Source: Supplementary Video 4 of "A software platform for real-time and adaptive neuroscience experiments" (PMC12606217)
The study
The authors built improv, software that analyses data during an experiment and uses the results to choose what to do next. Here it is used on live larval zebrafish (5-7 days old, embedded in agarose) to choose single neurons for optogenetic stimulation according to their responses to visual motion.

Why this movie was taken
It is an example recording from the photostimulation experiments. Fish carry nuclear GCaMP6s in neurons (elavl3:H2B-GCaMP6s; greyscale, brighter when calcium rises) and the red-shifted opsin rsChRmine (elavl3:rsChRmine-oScarlet-Kv2.1). One plane is imaged by two-photon at about 920 nm; the experiments targeted pretectum and hindbrain, but the regions in this view are not labelled. Symbols at top left show the visual stimulus (moving gratings projected from below; presumably one circle per eye) or, as a red dot, the time of a photostimulation event (1045 nm spiral scan on a chosen neuron, 200-300 ms). Imaging was typically 2.3 frames per second; the movie's frame interval and scale are not stated.

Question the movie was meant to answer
Does fluorescence across the field change in relation to visual stimuli or photostimulation, and if so, where and how?

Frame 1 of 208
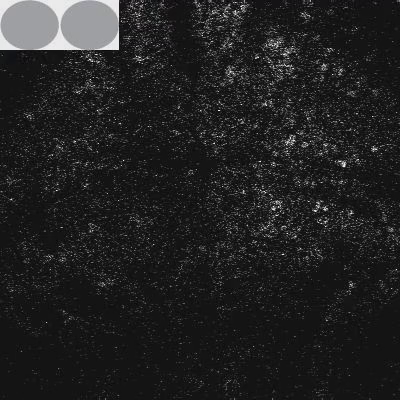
The tissue is the brain of a living zebrafish larva, with many neurons carrying GCaMP6s fused to histone H2B, so each cell body reports calcium from its nucleus. When a neuron fires, calcium enters through voltage-gated channels and spreads into the nucleus, so the signal rises and decays over seconds, well behind the spikes. In larval zebrafish generally, retinal ganglion cells cross to the opposite side of the brain, pretectal neurons extract the direction of whole-field motion and combine the two eyes, and hindbrain circuits turn this into swimming and eye movements. The same neurons carry rsChRmine, a light-gated cation channel held near the soma by its Kv2.1 tag, so light can depolarise a chosen cell without visual input and test whether it recruits others.

At this moment the brain appears to be near baseline: the stimulus symbol shows two plain discs, with no grating and no stimulation mark. Most nuclei barely rise above photon noise, while scattered nuclei and small clusters are brighter, mostly on one side of the dark gap that is probably the midline. These cells may be spontaneously active or simply express more indicator, and a slight tilt of the brain could explain the asymmetry. One frame cannot separate these.

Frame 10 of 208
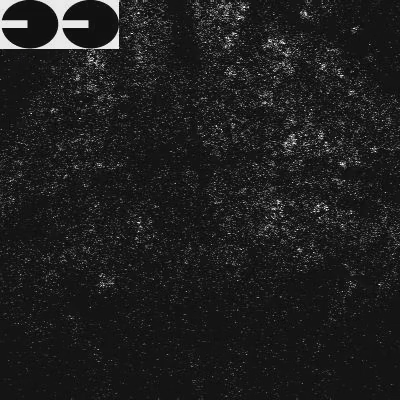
Neurons in the dimmer hemisphere are already beginning to respond as the fish is given a visual stimulus. The plain discs have become dark discs, each with a bar running from the centre toward the dimmer hemisphere's side. This is probably a shorthand for whole-field motion in that direction shown to both eyes, and it appears only in the last couple of frames. A scattered group of about 30 nuclei, most of them in that hemisphere and including the patch at its anterior edge, has gained roughly half its starting signal by now. (Anterior is assumed here; the view carries no orientation mark.)

Their climb begins two or three frames before the symbol changes. Nuclear calcium lags spikes, because calcium must enter the nucleus and GCaMP6s binds it slowly, so these cells cannot be answering motion that starts only with the symbol. The symbol probably marks the stimulus late or only approximately; firing that happened to begin first is the other possibility.

Most of the bright clusters in the opposite hemisphere stay lit before and after the switch, which favours high indicator expression or tonic firing over brief bursts.

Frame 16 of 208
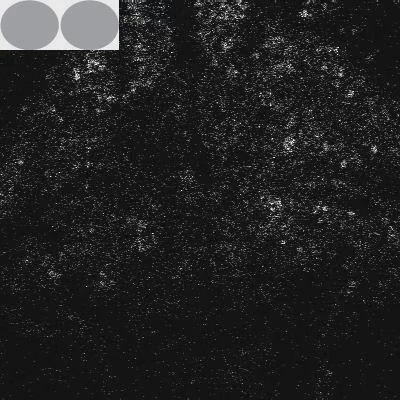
A group of neurons in the dimmer hemisphere is responding to the motion. Their nuclear GCaMP6s signal has roughly doubled from its starting level, climbing frame by frame while the stimulus is on. The active nuclei form the anterior patch noted earlier, a thin arc reaching toward the midline, a few cells along the lateral edge and a small posterior cluster. This slow, sustained climb fits calcium building up in nuclei as cells fire repeatedly, and the signal is still high now that the plain discs have returned, as expected from slow calcium clearance and indicator unbinding.

The opposite hemisphere behaves differently: a smaller set of its nuclei also brightens, but others, including part of its anterior group, lose signal. One side mostly rising while part of the other falls would suit direction-selective circuits that excite one side and suppress the other, though the fall may simply be ongoing activity running down. A focus shift explains this poorly, because the nuclei keep their places. One presentation cannot establish tuning, and a swim attempt could drive a similar pattern. Motion in the opposite direction would be the useful test.

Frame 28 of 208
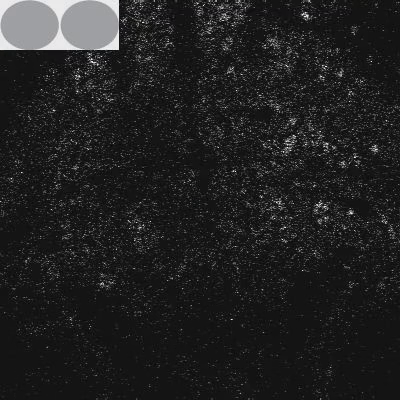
The neurons that rose during the motion are returning toward baseline now that the plain discs have stayed on, but only about half of their gain is gone. The anterior patch in the dimmer hemisphere loses signal gradually, and the arc of nuclei reaching toward the midline has almost merged with its surroundings. Firing has probably dropped, leaving calcium to be pumped out and GCaMP6s to release it slowly, so the nuclear signal outlasts the stimulus by many frames. This decay strengthens the case for a transient linked to the motion, though one spontaneous bout would look similar.

In the opposite hemisphere, the nuclei that lost signal during the motion stay low, and part of its anterior group dims a little further. Most other persistent clusters remain lit, again suggesting high expression or tonic firing, so the change is local and not a general loss of brightness. Release from the stimulus has therefore not yet restored the suppressed or quiet cells, which leaves open whether motion inhibited them or their firing was already running down.

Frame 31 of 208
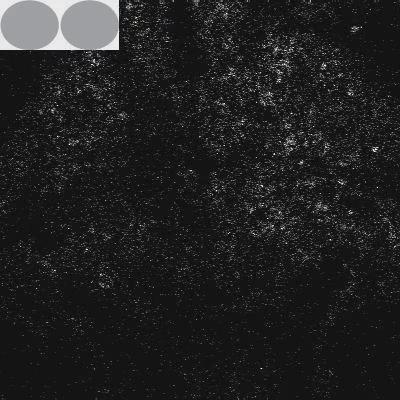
The recording has probably jumped forward in time, so neurons appear to change their activity all at once. For most of the interval the signals drift slowly, then in a single frame the pattern alters in both hemispheres: the anterior patch and the posterior cluster of the dimmer hemisphere, which were raised during the motion, are weaker, while an anterior group in the brighter hemisphere stands out again.

Nuclear GCaMP6s normally takes seconds to decay and would not drop in many cells together within one frame, so an unseen gap is the simplest explanation. The brain itself has not visibly moved: the same nuclei lie in the same places on both sides of the step, and only their brightness differs. A slight change of depth could contribute, but a lasting struggle or large tilt is unlikely.

If time has passed, the drop in the motion-responsive cells is the end of their recovery. The plain discs remain and no stimulation mark appears, so nothing shown explains the gains opposite, which are probably ongoing activity or rebound. Because the same cells remain in view, their next responses can be compared with this one.

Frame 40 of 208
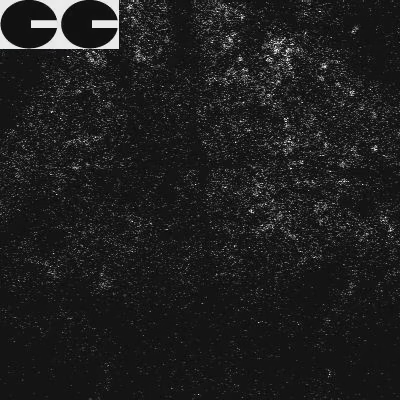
A second motion stimulus has just begun, this time in the opposite direction, and neurons in the brighter hemisphere are starting to respond. The bars in the discs now point toward that hemisphere's side. A tight anterior cluster there gains signal along with nuclei nearer the midline, and a broader set follows more weakly; together they are about a third brighter than a few frames ago. As at the first presentation, the climb begins a frame or two before the symbol changes, which favours a symbol that marks the stimulus late over chance firing.

In the dimmer hemisphere, the cells that rose during the first motion do not rise now, although the same nuclei are still in view. The response has therefore switched sides with the direction of motion. That is what direction-selective visual neurons would do: in other larvae, tectum, pretectum and hindbrain all contain leftward- and rightward-selective cells [PMC10774424]. One presentation of each direction cannot rule out a directed swim attempt as the cause. The rise is too gradual for the single-frame change seen at the jump, so calcium is a better explanation than movement.

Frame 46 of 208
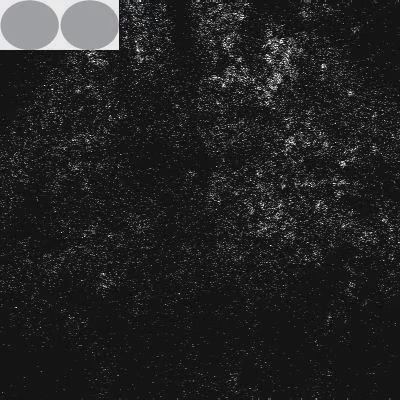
Neurons across much of the brighter hemisphere are being recruited further by the motion. Their GCaMP6s signal builds gradually while the stimulus stays on and is still climbing as the plain discs return; the anterior group gains most and has nearly doubled. Activity extends from the tight anterior cluster into nuclei just behind it and toward the midline, and nuclei in the middle and posterior parts of that hemisphere rise too. The anterior cells lead by a frame at most, so there is no clear wave; most of these cells are driven almost together. This sustained climb fits calcium accumulating in nuclei during repeated firing.

The dimmer hemisphere does not match this. A few of its anterior nuclei beside the midline brighten, but the cells that rose during the first motion stay near their starting level throughout. Those nuclei are still in the plane, so their silence is real evidence of selectivity and not loss from view. Opposite motions have so far raised almost separate sets of neurons, mainly on opposite sides. Decay during the plain discs would strengthen the visual link.

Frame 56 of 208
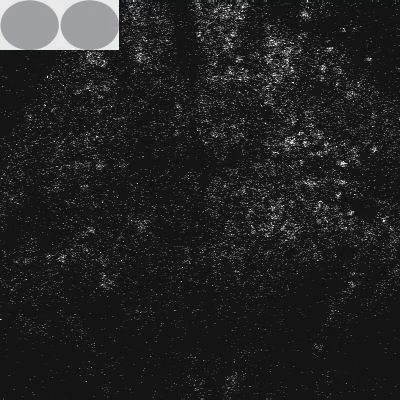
The neurons recruited by the second motion are mostly holding their calcium, with only the anterior ones clearly declining, although just the plain discs are shown. Signal in the brighter hemisphere peaks a few frames after the stimulus ends. The tight anterior cluster then loses about a quarter of its gain, while nuclei in the middle and posterior parts of the hemisphere stay near their peak. Slow nuclear calcium clearance alone would lower all of them, so some cells are probably still firing. Persistent firing after motion would suit circuits that accumulate evidence over seconds, but ongoing spontaneous activity could do the same.

The first response lost more of its gain over a similar time, so the two presentations differ in duration as well as side. The dimmer hemisphere's first-motion cells remain at their low level, and some nuclei near its lateral edge dim slightly, which argues against a matched response on both sides. The uneven decline also argues against bleaching or a general loss of excitation. A slow focus drift could still add to these differences.

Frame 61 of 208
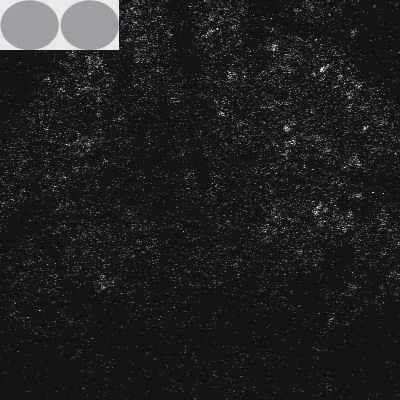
The set of neurons in view has changed in a single frame, and this is a change of recording, not a response of the brain. Until then activity is nearly steady: the neurons recruited by the second motion fade only slightly, so part of their signal is probably tonic firing. Then the anterior group, lateral nuclei in the middle of the brighter hemisphere and posterior nuclei on both sides of the midline dim or vanish together, while different nuclei appear. GCaMP6s in nuclei cannot lose calcium that fast, and the plain discs carry no stimulation mark.

This jump comes 30 frames after the last one, at the same point in the stimulus cycle, so the movie is probably built from joined trials. It is larger than the earlier jump: the tissue is displaced slightly along the head-tail axis and many nuclei no longer match, although the main dark gaps remain. The plane has therefore probably moved a little in depth. The two motion presentations were seen in the same cells, but what follows samples a partly different set, and cells can be traced across this step only with caution.

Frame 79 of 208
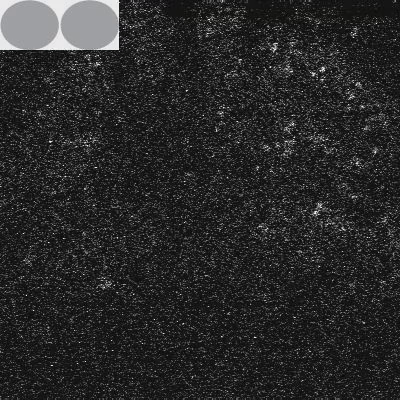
No neuron shows a convincing calcium response by the end of this interval, although the photostimulation mark comes and goes. The bright nuclei of the lateral hemisphere, the patch in the dimmer hemisphere and the isolated posterior cluster hold their places, with no more than frame-to-frame flicker. The plane is therefore stable, and these cells were neither recruited nor silenced. The targeted neuron is not marked, so a small response in it could be missed.

In the last frame signal rises almost uniformly, even where there was hardly any tissue signal, while the first scanned lines at the anterior edge stay dark. That is stray light switching on mid-scan, not calcium. A 1045 nm beam held on one neuron would do this, because fluorescence it excites there is added to every pixel. Stimulation may thus really begin here, after its symbol, so any response should appear in coming frames.

The mark arrives 30 frames after the previous motion onset and stays as long as the motion symbol did, which supports joined trials with the symbol placed at a fixed point in each.

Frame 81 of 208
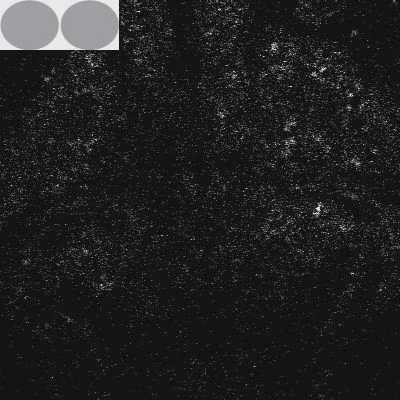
The photostimulation has just ended, and a group of neurons is probably beginning to respond. The excess signal fills most of the next frame, then stops at one scan line across the whole brain, leaving the posterior tissue dark; by the last frame the background is low everywhere. Neurons clearing nuclear calcium would fade over seconds, each at its own pace, so this supports light from the stimulating beam. It lasts about 1.8 frames: 0.8 s at the typical imaging rate, longer than the stated 200-300 ms, so this movie may run faster or the pulse may be longer.

If the beam reached its neuron, rsChRmine should have let in cations and driven spikes within milliseconds, with nuclear GCaMP6s following later. In this first clean frame a compact patch in the anterior part of the dimmer hemisphere and scattered nuclei along its lateral edge are brighter than before the pulse, while the average over all nuclei has returned to its earlier level. Leftover stray light would have raised every nucleus. One clean frame cannot separate a true onset from flicker; a sustained rise should follow if these cells were driven or recruited.

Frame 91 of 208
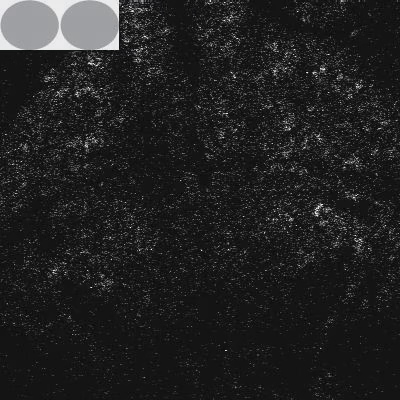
Photostimulation has been followed by a sustained calcium rise in a distributed group of neurons. The compact patch in the anterior part of the dimmer hemisphere climbs within a few frames to nearly twice its earlier signal and stays there, and nuclei along that hemisphere's lateral edge, beside the midline and in a few sites opposite rise with it. This slow climb to a plateau fits opsin-driven spikes, or input from driven cells, followed by calcium entering nuclei. The bright posterior nucleus of the lateral hemisphere changes little, and most nuclei do not rise, so this is neither residual stray light nor a general gain in detection.

The target is unmarked, so the anterior patch may contain the stimulated neuron or may have been recruited by it. A swim or a startle triggered by the light could also activate such a set.

In the last frame a row of anterior nuclei in the dimmer hemisphere stands out and other cells step up or down together. This comes 30 frames after the previous jump, so a new trial in the same plane is likelier than further recruitment; the responding cells are still bright across it, so little time has probably been cut.

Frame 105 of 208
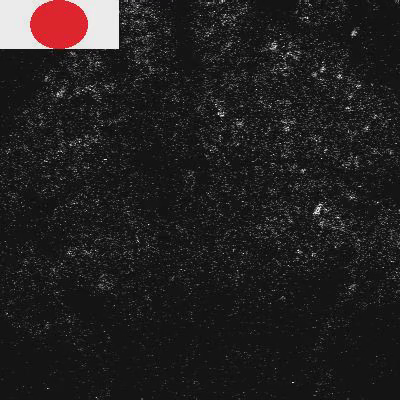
The neurons that rose after the last pulse are recovering, and the next photostimulation pulse has not arrived yet. As a group, the nuclei along the lateral edge of the dimmer hemisphere and those scattered elsewhere lose most of their added signal over about ten frames, as expected when firing has stopped and calcium leaves the nucleus slowly. The anterior patch fades more slowly and is still well above its earlier level. The stimulation mark has returned 30 frames after the last one, but the field shows no flood of stray light. That light came several frames after the mark in the previous trial, so the present decline is not a response to the new mark.

One neuron behaves differently. A nucleus at the lateral end of the anterior row in the dimmer hemisphere brightens before the mark appears and stays lit, probably from spontaneous firing. Elsewhere nuclei waver from frame to frame without coordinated change. The persistent posterior nucleus opposite also gains a little during the same frames, so slow ongoing activity is present on both sides. The plane is unchanged, and the baseline for the next pulse is therefore still falling in some cells.

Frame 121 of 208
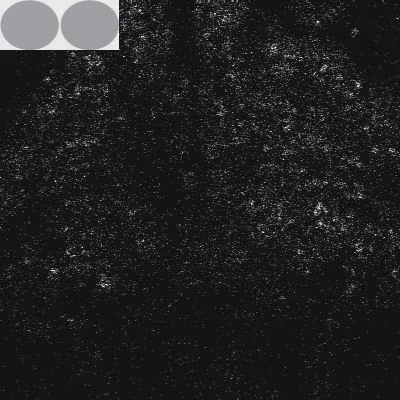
The second photostimulation pulse arrives and the same distributed group of neurons rises again. A faint flood of stray light, much weaker than before, begins partway through one frame and fills the next, 14 frames after the mark appeared. Within a few frames the anterior patch of the dimmer hemisphere roughly doubles its signal, and the nuclei along that hemisphere's lateral edge and the scattered sites opposite climb with it. Repetition in the same cells after a pulse at a different delay makes spontaneous activity or drift an unlikely cause. The response could still be direct, recruited through the network, or part of a swim evoked by the light.

The nucleus at the lateral end of the anterior row also gains, but it was already climbing before the light, so its share in the response is uncertain. The weaker flood suggests a different target, depth or power, yet the response is not smaller, which hints at recruitment beyond one directly driven cell.

By the last frame that lateral nucleus is indistinct and the anterior patch has weakened. Falling exactly 30 frames after the previous jump, this is probably another join within the same plane, with part of the decay hidden in the gap.

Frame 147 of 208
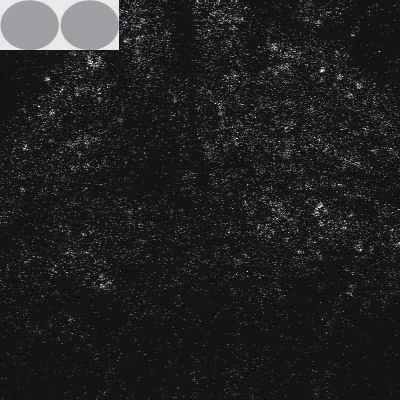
The third photostimulation pulse has again been followed by a rise in the same group of neurons. After the mark goes, a faint flood of stray light spans parts of three frames, starting about 11 frames after the mark appeared. The compact anterior patch of the dimmer hemisphere is at its lowest just before this light, then nearly doubles and stays high. Nuclei along that hemisphere's lateral edge, including the isolated one at its anterior end, brighten over the next frames, as do a few sites opposite such as a nucleus medial to the persistent posterior cluster. A delayed climb locked to the light, and not to the mark, fits opsin-driven firing and its consequences followed by slow nuclear calcium accumulation.

Most other nuclei, including the persistent posterior cluster opposite, do not join, and some in the anterior-lateral part of that hemisphere dim slightly. The responding set is therefore selective and lies mainly on one side. The target is unmarked, so which of these cells was driven directly and which were recruited remains open, and a stereotyped reaction to the light would look the same. Early in the interval the cells were still falling from the previous response, which shows how long nuclear calcium takes to clear.

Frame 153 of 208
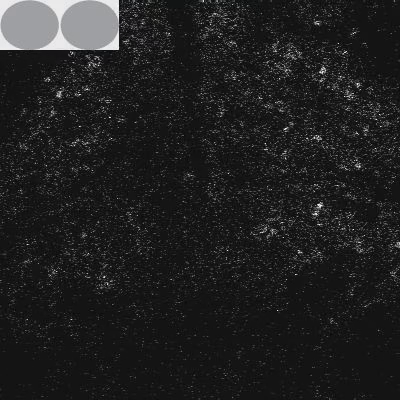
The apparent activity changes again in one frame because a new trial begins, not because the brain responds. For the first few frames the neurons that rose after the last pulse stay high: the anterior patch in the dimmer hemisphere keeps its signal, and the persistent posterior cluster opposite holds its broad outline. Then that patch drops sharply, a compact nucleus just behind and lateral to it more than doubles, and the posterior cluster becomes tighter and brighter. These new levels persist, so they exceed flicker.

The step falls 30 frames after the last one with no stimulation mark, and nuclear GCaMP6s could not fall that fast through calcium clearance in one frame. The nuclei keep their positions, so this is the same plane, and the patch's fall is probably calcium decay during the missing time; a very small depth change could add to individual gains. The compact lateral nucleus also stood out in an earlier trial and then went dim, so it is probably a spontaneously active cell that switched on again during the gap. The scattered responders have not all returned to baseline, and the next pulse will again meet cells that are still recovering.

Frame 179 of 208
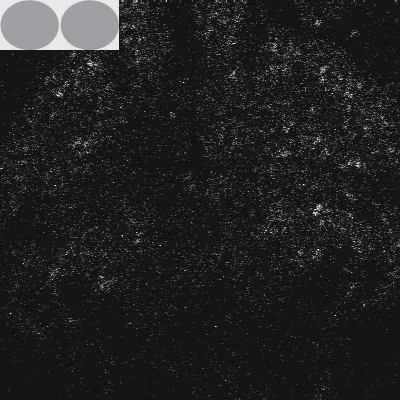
The fourth photostimulation pulse is followed by the same selective rise as the earlier ones. A very faint flood of stray light crosses parts of three frames, beginning about 11 frames after the mark appears. The anterior patch of the dimmer hemisphere, which had fallen to its lowest level before the light, then doubles and forms a small, sharp focus by the end, and nuclei along that hemisphere's lateral edge and at a few sites opposite climb with it. Four similar responses in the same cells, each delayed behind its own light and not its mark, make photostimulation the best explanation. Slow nuclear calcium accumulation accounts for the late peak.

The compact nucleus just behind the patch stays lit throughout, which points to high GCaMP6s expression or tonic firing. Several nuclei in the anterior-lateral part of the opposite hemisphere become slightly less bright after the pulse. This could be inhibition from the recruited circuit, but the drop is small and slow drift could explain it.

The stray light has weakened from trial to trial while the response has not. Direct excitation of one unmarked cell may therefore be only part of it, with recruited neurons or an evoked movement supplying the rest.

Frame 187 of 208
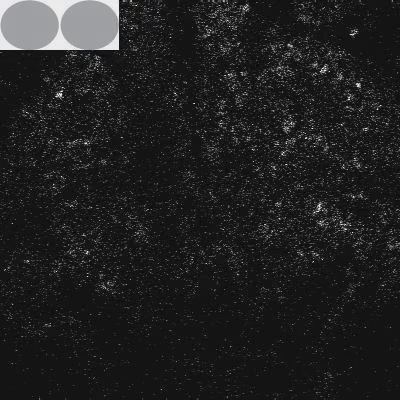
The recording has moved on to another trial in the same plane, and the neurons that answered the last pulse have partly recovered in the gap. The anterior patch of the dimmer hemisphere was bright up to the step and is now about half as strong and diffuse. With its nuclei in unchanged positions, that is what calcium decay during missing time would leave. The other responders are also lower but not yet at baseline.

At the same step, a chain of nuclei along the anterior-lateral margin of the brighter hemisphere and a nucleus deeper in its middle become distinct, and they stay recognisable despite flicker. The step comes 30 frames after the last one, with only plain discs shown, and the pattern then holds instead of climbing, so these cells probably changed activity during the gap or came slightly better into focus. Neither points to recruitment by the earlier pulse.

The persistent posterior cluster and the compact lateral nucleus of the dimmer hemisphere keep their places. That nucleus flickers widely around a high level on both sides of the step, consistent with strong expression or tonic firing.

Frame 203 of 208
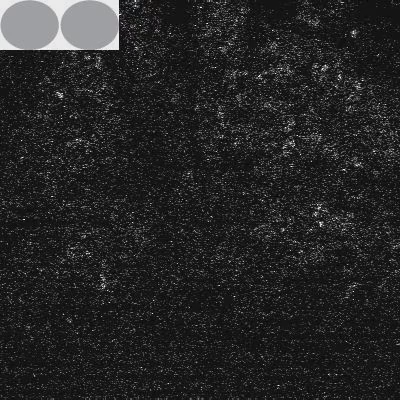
The brain is receiving its photostimulation only at the end of this interval, so no calcium response can be expected yet. The mark has already come and gone when signal rises in the last frame across tissue and nearly empty posterior areas alike, while the most anterior gaps stay dark. As in the earlier trials, light added partway through a scan explains this better than neurons firing together. The background is stronger than in the last three trials though weaker than in the first, perhaps because the beam is on a different cell, depth or power. It comes 14 frames after the mark appeared, within the range seen before, so the mark tells only roughly when light reaches the tissue.

Up to that point the neurons only fluctuate: the anterior patch that answered the previous pulses stays low, the compact lateral nucleus holds its signal, and the posterior cluster opposite dims a little while keeping its place. A band of nuclei in the dimmer hemisphere wavers without a sustained climb. The anterior-lateral chain looks fainter at the end, but raised background lowers contrast. Any driven or recruited neuron should rise next, though few frames remain.

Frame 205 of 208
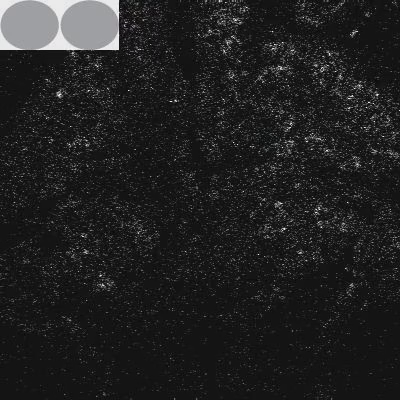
The photostimulation has just ended, and a few neurons of the brighter hemisphere may be starting to respond. The added signal persists through most of the next frame, then stops at one scan line across the posterior tissue, and by the last frame the empty areas are dark again. Nuclei clearing calcium could not fall together like that, so this supports light from the stimulating beam. It lasts about 1.8 frames, the same as in the first stimulation trial, which fits a pulse of fixed length delivered at a variable delay after its mark.

With the background gone, the anterior-lateral chain of nuclei is distinct again, so its fainter look was lost contrast rather than reduced firing, and a nucleus at its anterior end is brighter than before the pulse. A small nucleus just medial to the posterior cluster is nearly twice its earlier level. That second cell also rose after each of the four previous pulses, so a response is more plausible than unmasking. The anterior patch of the dimmer hemisphere, the strongest responder before, shows no gain yet. One clean frame cannot settle whether these are onsets or flicker.

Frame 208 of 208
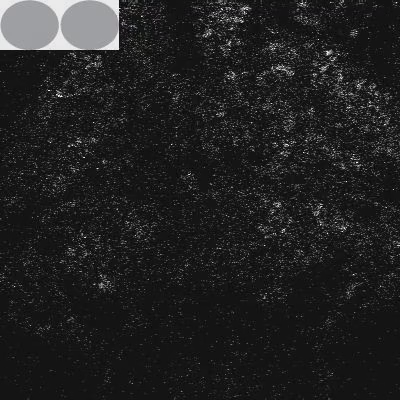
Some neurons of the brighter hemisphere have probably responded to this last photostimulation by the time the movie ends. The small nucleus medial to the posterior cluster flickers from frame to frame but stays well above its level before the pulse, and the nucleus at the anterior end of the anterior-lateral chain has climbed to more than twice its earlier signal. Other anterior nuclei of that hemisphere, toward the midline, also gain. The stray light is gone, so this is not unmasking, and a rise of this size does not appear when the same comparison is made in the frames before the pulse. With only four clean frames, about 1.7 s at the typical imaging rate, nuclear calcium would still be building, so the full response and its decay are not seen.

The dimmer hemisphere behaves differently from before: its anterior patch, which doubled after each of the four earlier pulses, does not rise, and its compact lateral nucleus wavers without a trend. The responding set has therefore shifted sides. A different target could explain that, as could a different reaction of the fish, since the stimulated neuron is unmarked.

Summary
Neurons across this larval zebrafish brain report calcium from their nuclei through GCaMP6s, so the signal builds and fades over seconds after firing. Retinal signals about motion are known to reach pretectum, then hindbrain motor circuits; rsChRmine allows light to bypass that pathway.

Motion in opposite directions is marked at frames 9-15 and 39-45. The first roughly doubles the signal of about 30 nuclei, mostly in the dimmer hemisphere, by frame 16; half the gain is gone by 28. The second recruits a larger group, mostly opposite, by 46-48, and most of it stays raised to 60.

From frame 61, photostimulation marks replace gratings. Light floods the scan at 79-80, 113-114, 140-142, 170-172 and 203-204, strongly in the first and last trials and faintly between. After each of the first four pulses the same scattered nuclei rise, mainly in the dimmer hemisphere; after the last, nuclei opposite probably do. Abrupt changes every 30 frames (31 to 181) are joins between trials. Only the one at 61 clearly changes the plane.

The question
Yes: fluorescence changes locally with both kinds of stimulus. Opposite motions raise almost separate sets of cells, mainly in opposite hemispheres, although both sets are in view each time. This suits direction-selective neurons, but each direction is shown once. The rises start one to three frames before the symbols, which therefore mark stimulus times only roughly.

For photostimulation, the floods begin and end mid-scan and are not calcium. After those at 79-172, one anterior nucleus goes from about 55-70 to 95-110 brightness units each time, and nuclei along the lateral edge climb with it. Cells picked from three of these trials also rise in the fourth, and pretended pulse times show almost no such rise. The last trial has only four clean frames, so its response is less certain. Targets are unmarked, so directly driven and recruited neurons cannot be told apart, and a movement evoked by the light is possible.

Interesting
Reversing the motion switches the responding side (16 versus 46), and part of the opposite anterior group dims during the first motion. Confidence is good for the switch, moderate for tuning. Directed swim attempts could add to it. Repeated left, right and one-eye motion, with tail recording, would separate these.

The stray light differs more than tenfold between trials, yet the same cells respond to the first four pulses (90, 120, 147, 179) with similar gains. This could reflect recruitment of a shared network, or a common reaction of the fish to the light. Confidence in the repetition is high, in its cause low. Marking the target, moving the beam off any cell and opsin-free siblings would test it.

Some nuclei stay bright through most trials, such as posterior clusters on both sides from frame 61 on (81, 153, 179). High expression, tonic firing or weak opsin activation by the imaging beam could explain it. Imaging near 920 nm is known to affect another red-shifted opsin, C1V1, in mouse cortex [PMC12831606]. Different imaging powers and a calcium-insensitive nuclear marker would distinguish these.

